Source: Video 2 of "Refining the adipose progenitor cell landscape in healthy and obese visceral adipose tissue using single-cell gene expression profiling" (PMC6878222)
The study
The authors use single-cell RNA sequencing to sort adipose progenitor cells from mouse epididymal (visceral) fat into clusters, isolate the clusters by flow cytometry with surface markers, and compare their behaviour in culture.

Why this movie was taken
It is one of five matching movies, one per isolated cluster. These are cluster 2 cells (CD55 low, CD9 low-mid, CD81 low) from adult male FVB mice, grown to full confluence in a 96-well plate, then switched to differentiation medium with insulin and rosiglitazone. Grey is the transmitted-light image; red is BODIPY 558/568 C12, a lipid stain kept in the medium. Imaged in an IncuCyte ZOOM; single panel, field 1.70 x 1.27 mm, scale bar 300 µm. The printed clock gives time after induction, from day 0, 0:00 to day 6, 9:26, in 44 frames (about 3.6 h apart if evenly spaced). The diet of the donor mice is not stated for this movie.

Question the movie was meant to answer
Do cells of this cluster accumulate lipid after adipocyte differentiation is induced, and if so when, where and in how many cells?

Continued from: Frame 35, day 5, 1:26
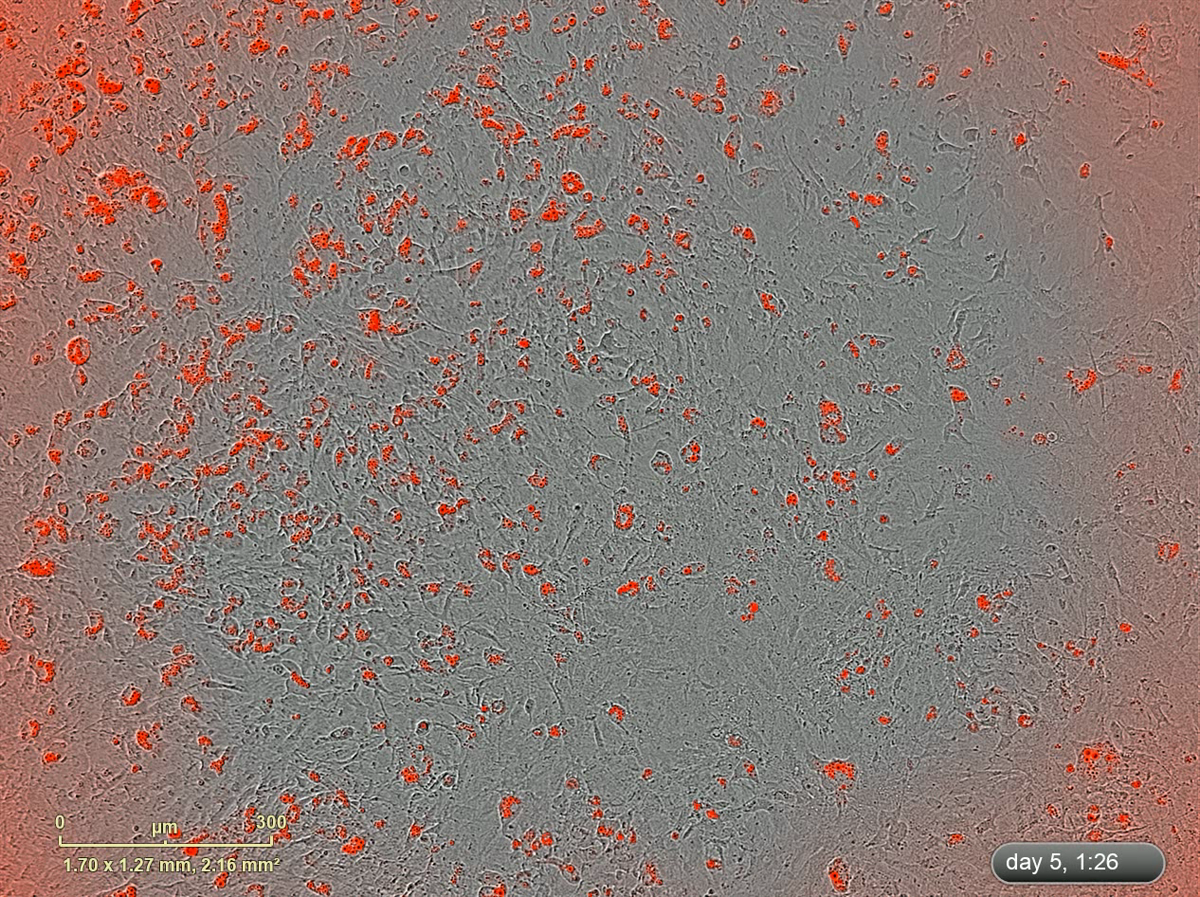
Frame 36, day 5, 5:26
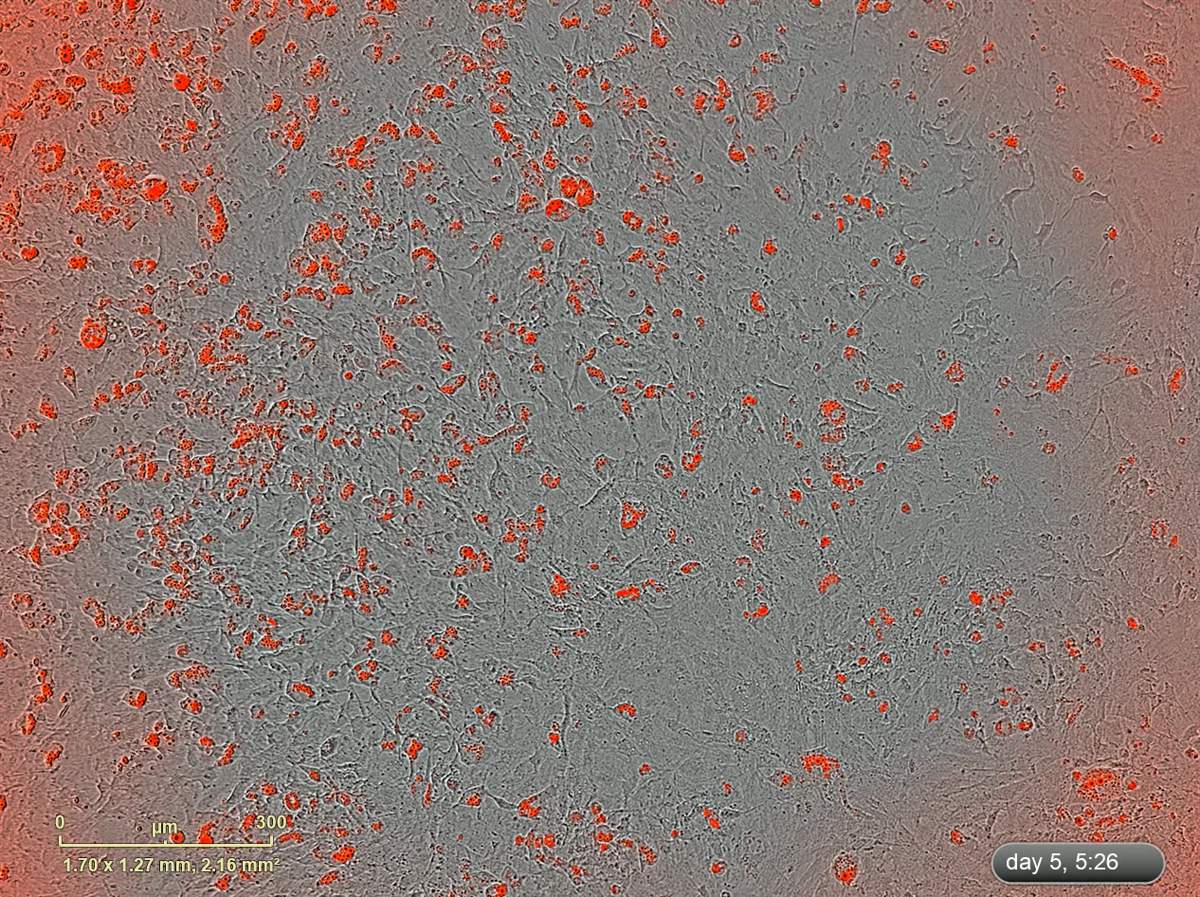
Lipid-storing cluster 2 cells continue to round, unfold and change neighbours over these four hours, with no clear new recruitment. The sphere near the left edge is still round and droplet-filled, now at least eight hours after it first rounded, which further disfavours mitosis. It has moved again, while the small loaded body that lay against it is probably the spindle-shaped cell left behind, so their contact was brief.

Other loaded cells round up too. In the upper left, a curved group separates and one member becomes a bright-edged sphere with dense lipid. Above the middle of the sheet, the ring cell and loaded cells that lay separately just below it give way to a tight set of compact, bright-edged bodies. Enough loaded neighbours were already close by to supply them, so gathering and contraction explain the set without a division, though one cannot be excluded. The dense body to the left of these probably loosens into arcs, so condensation there was also reversible.

Adhesion and cortical tension probably drive these changes. Droplets stay multilocular, and many spindles remain unstained.

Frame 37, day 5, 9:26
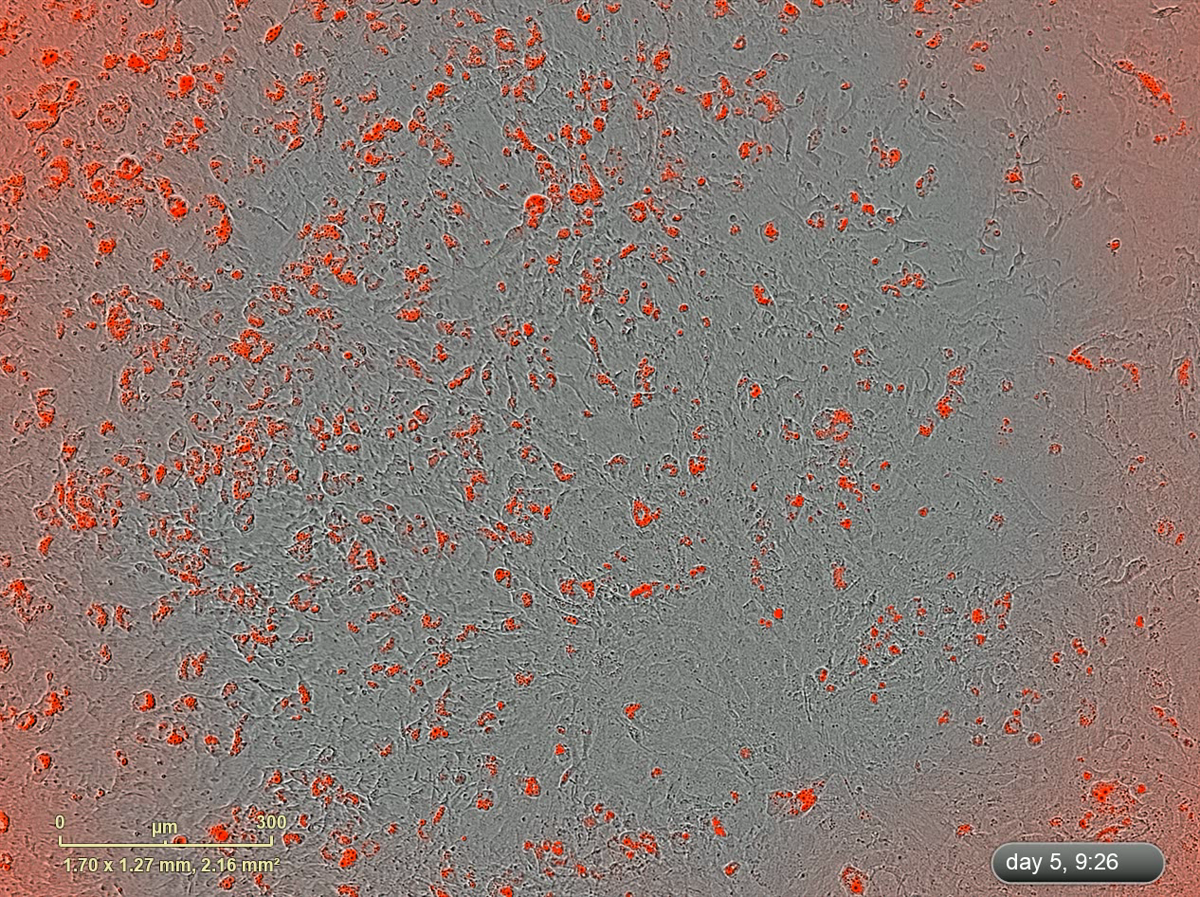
The long-rounded cluster 2 cell near the left edge is probably spreading again. In its place, slightly displaced, lies an oval cell without the bright spherical rim, its droplets now separate and granular. If this is the same cell, it stayed rounded for at least eight hours and kept its lipid, which favours reversible contraction with weakened adhesion over division, detachment or death.

The tight set above the middle of the sheet also comes apart: one member lies to the side as a bright-edged sphere, while the others form an irregular, lobed mass. That leaves no clear sign of a division there. In the upper left, two rounded, loaded cells now sit near the earlier single sphere, probably because a neighbour rounded, though their identities are uncertain.

Meanwhile the curved loaded cell beside them and the ring cell below the middle barely change, so remodelling is cell by cell. Droplets remain multilocular, with no clear new recruitment and many unstained spindles.

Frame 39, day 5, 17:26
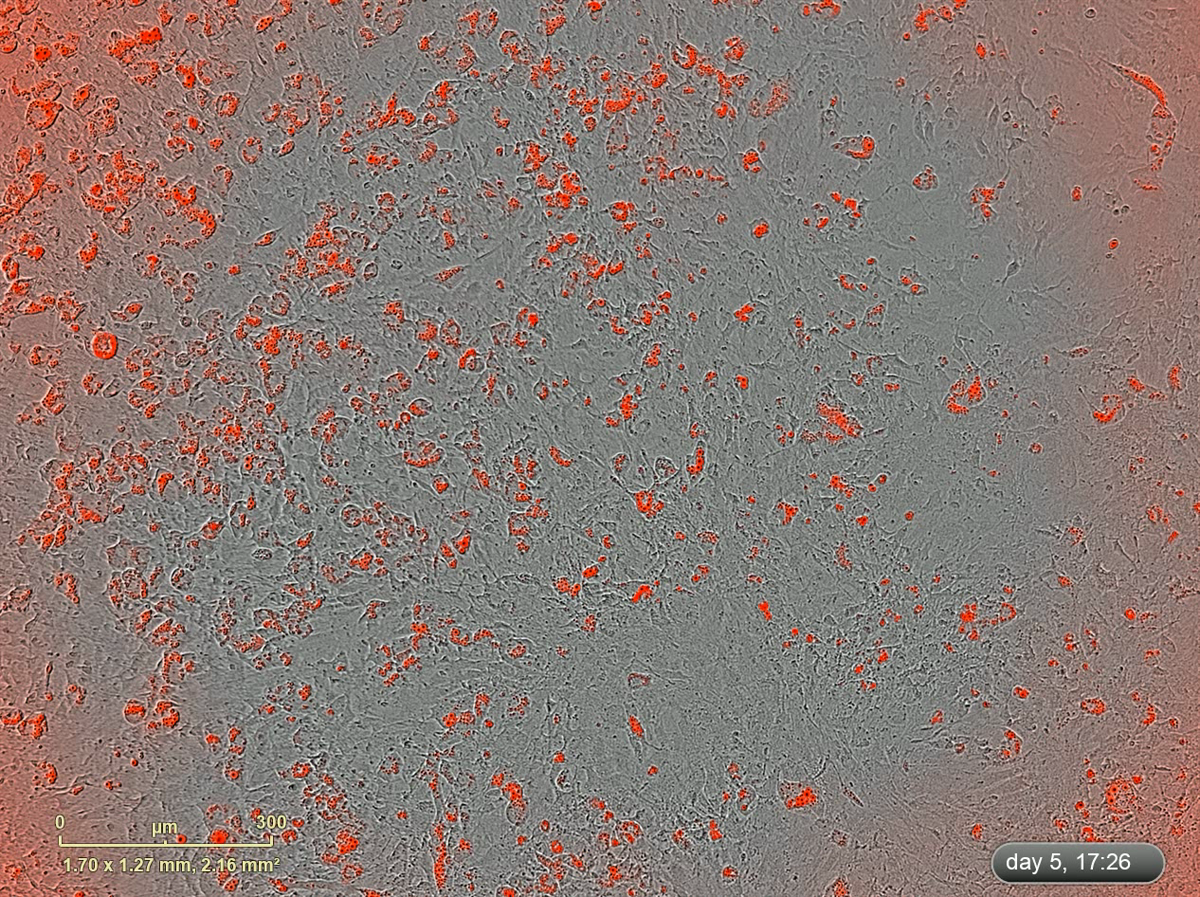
Lipid-storing cluster 2 cells again change shape more than they change in number over these eight hours. Near the left edge, the oval cell that seemed to have spread gives way by day 5, 13:26 to a bright-edged sphere, which four hours later holds a thick droplet ring around a clearer centre. If it is one cell, it rounds repeatedly without losing its lipid, probably through fluctuating adhesion and cortical tension; my reading of renewed spreading therefore described only a brief phase.

Other cells open up. The bright-edged spheres in the upper left and above the middle give way to granular groups, and a loaded cell near the lower right corner broadens into a wide droplet ring. A rosette right of the middle instead draws into an elongated band.

In the crowded left patch, more cells show oval borders and separately resolved droplets, consistent with spreading or droplet growth, though focus may contribute. Storage remains multilocular, and many spindles stay unstained.

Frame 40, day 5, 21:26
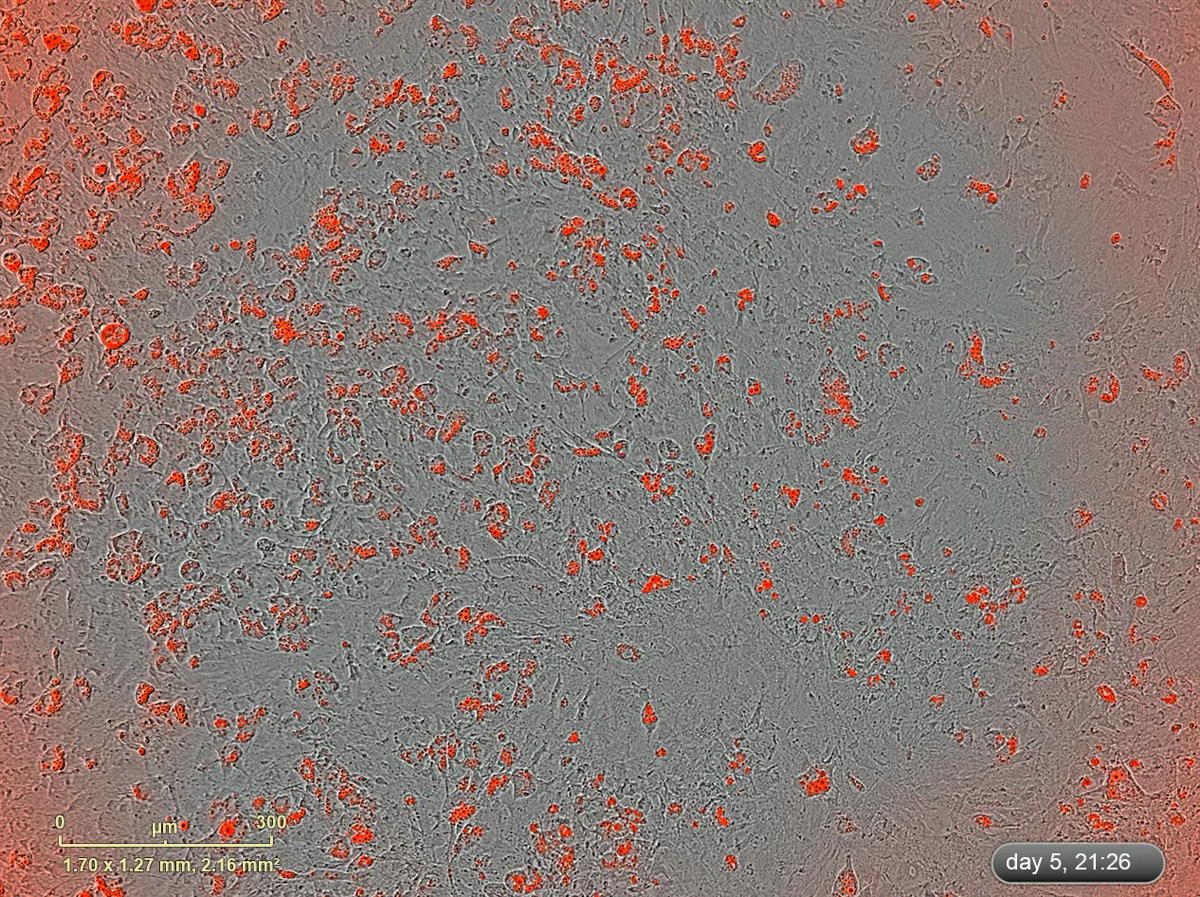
Lipid-storing cluster 2 cells keep rearranging over these four hours, with no clear new recruitment. The lobed group above the middle of the sheet draws out into a longer chain of granular cells, with one droplet ring at its end, so its members were tightly packed rather than fused. The dense group to its left also loosens along its lower side, where separate oval cells with droplet arcs now lie. Both changes probably reflect local adhesion and tension.

Near the left edge, the sphere is still round and its droplet ring has become a more evenly filled disc, through redistribution or a tilt of the cell. If it is the same cell, it has kept its lipid for a full day since first rounding, with one brief interruption, which argues against mitosis or rapid death.

Near the lower right corner, the wide ring draws into a denser cluster, so its spreading was temporary too. Droplets remain multilocular and many spindles unstained.

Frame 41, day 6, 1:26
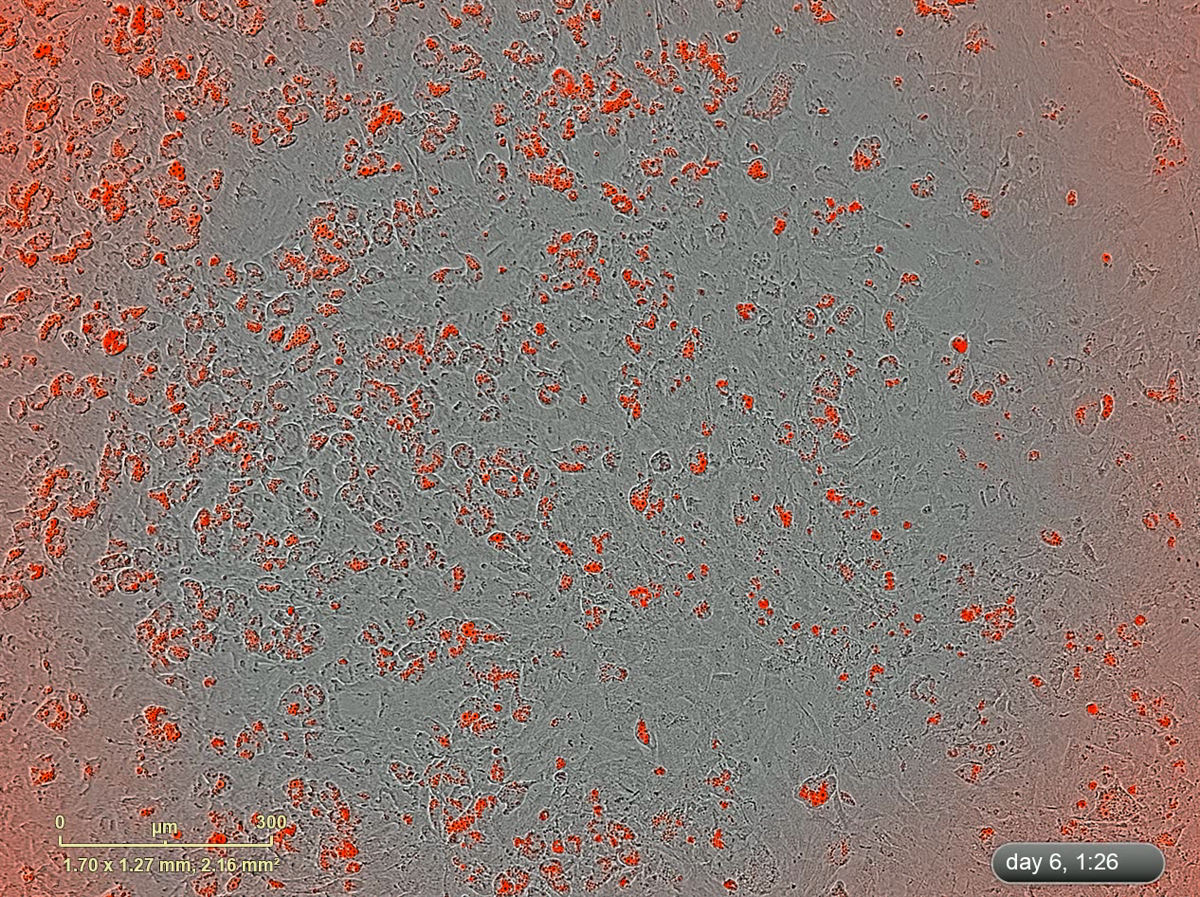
Lipid-storing cluster 2 cells in the crowded left patch loosen and spread over these four hours, with no clear new recruitment. The dense group at its upper right opens into neighbouring cells with arcs and rings of separate droplets, and many nearby cells gain broad oval borders. Relaxing cortical tension would let cytoplasm and droplets spread out. Some droplets look larger, consistent with continued esterification or fusion, but borders and droplets sharpen across much of the field, so a focus change probably accounts for part of this.

The sphere near the left edge is still round, now about 28 hours after the first rounding if it is one cell. Its lipid goes from a fairly even disc to lobes beside a clearer sector, showing internal rearrangement or rotation without obvious loss. Above the middle, the granular chain separates into two loaded groups, so those contacts were temporary. Storage remains multilocular, with many unstained spindles.

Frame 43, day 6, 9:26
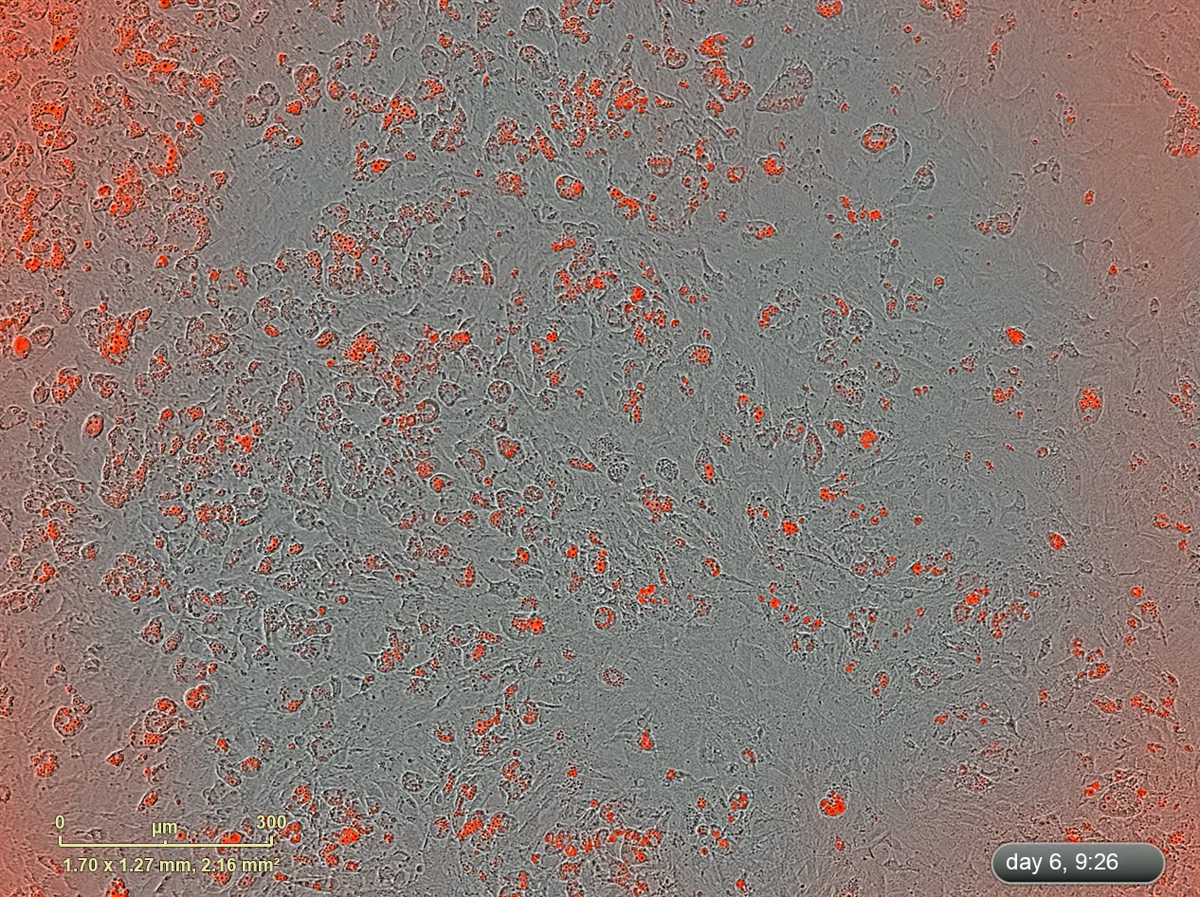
Lipid-storing cluster 2 cells end the movie still remodelling, with no clear new recruitment. The sphere near the left edge, if it is one cell, becomes a broader disc of separate droplets by day 6, 5:26, about 32 hours after first rounding. By 9:26 an irregular, granular mass lies in its place, so the cell has probably spread again with its lipid retained. An angular loaded cell near the lower right does the reverse, drawing in its processes and rounding up.

In the left patch, cells broaden and their droplets disperse. BODIPY weakens across the whole field, most at the left: its stained area falls by about a third, but loaded clusters by only about a tenth. A well of another cluster dims similarly over the same hours, so dye, focus or another shared cause is likelier than loss of fat special to these cells; lipolysis cannot be excluded.

Overall, cluster 2 is adipogenic but incompletely so under these conditions: storage became visible on day 2 of the experiment (clock day 1), surged from clock day 2 into day 3, then slowed. Droplets remain multilocular. Loaded cells now crowd both the left and the middle and stay sparse at the right, among many unstained spindles that may be uncommitted, refractory or slower.

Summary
Cluster 2 progenitors begin as a confluent, nearly lipid-free sheet of spindles. Insulin and rosiglitazone are known to drive PPARγ-dependent fatty-acid uptake and triglyceride synthesis; the movie shows only the resulting lipid, through BODIPY C12. No storage is visible through day 1, 0:00. The first convincing droplets appear around day 1, 9:26, in scattered cells, reaching roughly two dozen stained clusters by day 1, 21:26. Clusters then increase sharply from about day 2, 9:26, to about 230 by 17:26 and about 400 by day 3, 9:26.

Growth is slow after that, reaching roughly 480 clusters by day 5, 21:26. The left side was nearly full by then, and most of this late gain came in the middle and at the right. Committed cells also filled further, and their droplets gathered, spread and formed rings as the cells moved, rounded, flattened and changed neighbours. By day 6, 9:26 many are broad and packed with separate droplets, though BODIPY has dimmed. They remain multilocular, among spindles with no visible lipid.

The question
Yes, cells of this cluster accumulate lipid after induction. Day 0, 0:00 gives the baseline, frames from day 1, 9:26 to 21:26 show onset, day 2, 9:26 to day 3, 9:26 the rapid rise, and day 3, 13:26 to day 5, 21:26 slow further accumulation. Lipid often lies beside or around the probable nucleus. Loaded cells are densest at the left at first, about equally dense at the left and in the middle by the end, and always sparser at the right.

The movie answers whether and when clearly, and where fairly well. It answers how many only partly: several hundred cells probably hold lipid by the end, but without a nuclear marker, and with overlapping cells and uneven BODIPY background, I cannot give a percentage. In the matching movies, one well each and not corrected for cell number, the same count gives about 110 clusters near day 6 for clusters 1 and 5 and about 320 for cluster 6. Cluster 4 reaches about 450, but starts about a day later.

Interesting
1. Loaded cells round up for hours and then spread, apparently without losing lipid; one near the left edge did so for about 32 hours, with a brief interruption. This could mean fluctuating adhesion and contractility during conversion. Moderately sure, since identities are uncertain. Test by tracking nuclear- and actin-labelled cells, with and without a ROCK inhibitor applied only after loading, because pan-ROCK inhibitors enhance adipogenesis in 3T3-L1 cells (PMC5802830).

2. Conversion is regional. Granular, droplet-filled cells are also denser at the left than at the right in transmitted light, and the cluster 4 and 6 wells are densest on a different side, so a fixed optical bias is not the cause. Local density, paracrine signals or clonal differences could explain it. So could uneven insulin response, which in 3T3-L1 cells separates lipid-rich from lipid-poor cells that both express PPARγ (PMC2663816). Sure of the pattern, unsure of the cause. Test with controlled seeding, barcoded cells and conditioned medium.

3. From day 5, 21:26 to day 6, 9:26 the stained area falls by about 40%, though cells stay granular with droplets and loaded clusters fall by only about an eighth. The cluster 6 well dims by a similar fraction over the same hours, which favours dye depletion, focus or a shared medium effect. Dilution by new triglyceride made from glucose, or lipolysis, could look similar. Low confidence in any one cause. Test with an endpoint neutral-lipid stain, fresh dye, isotope-labelled glucose and glycerol release.

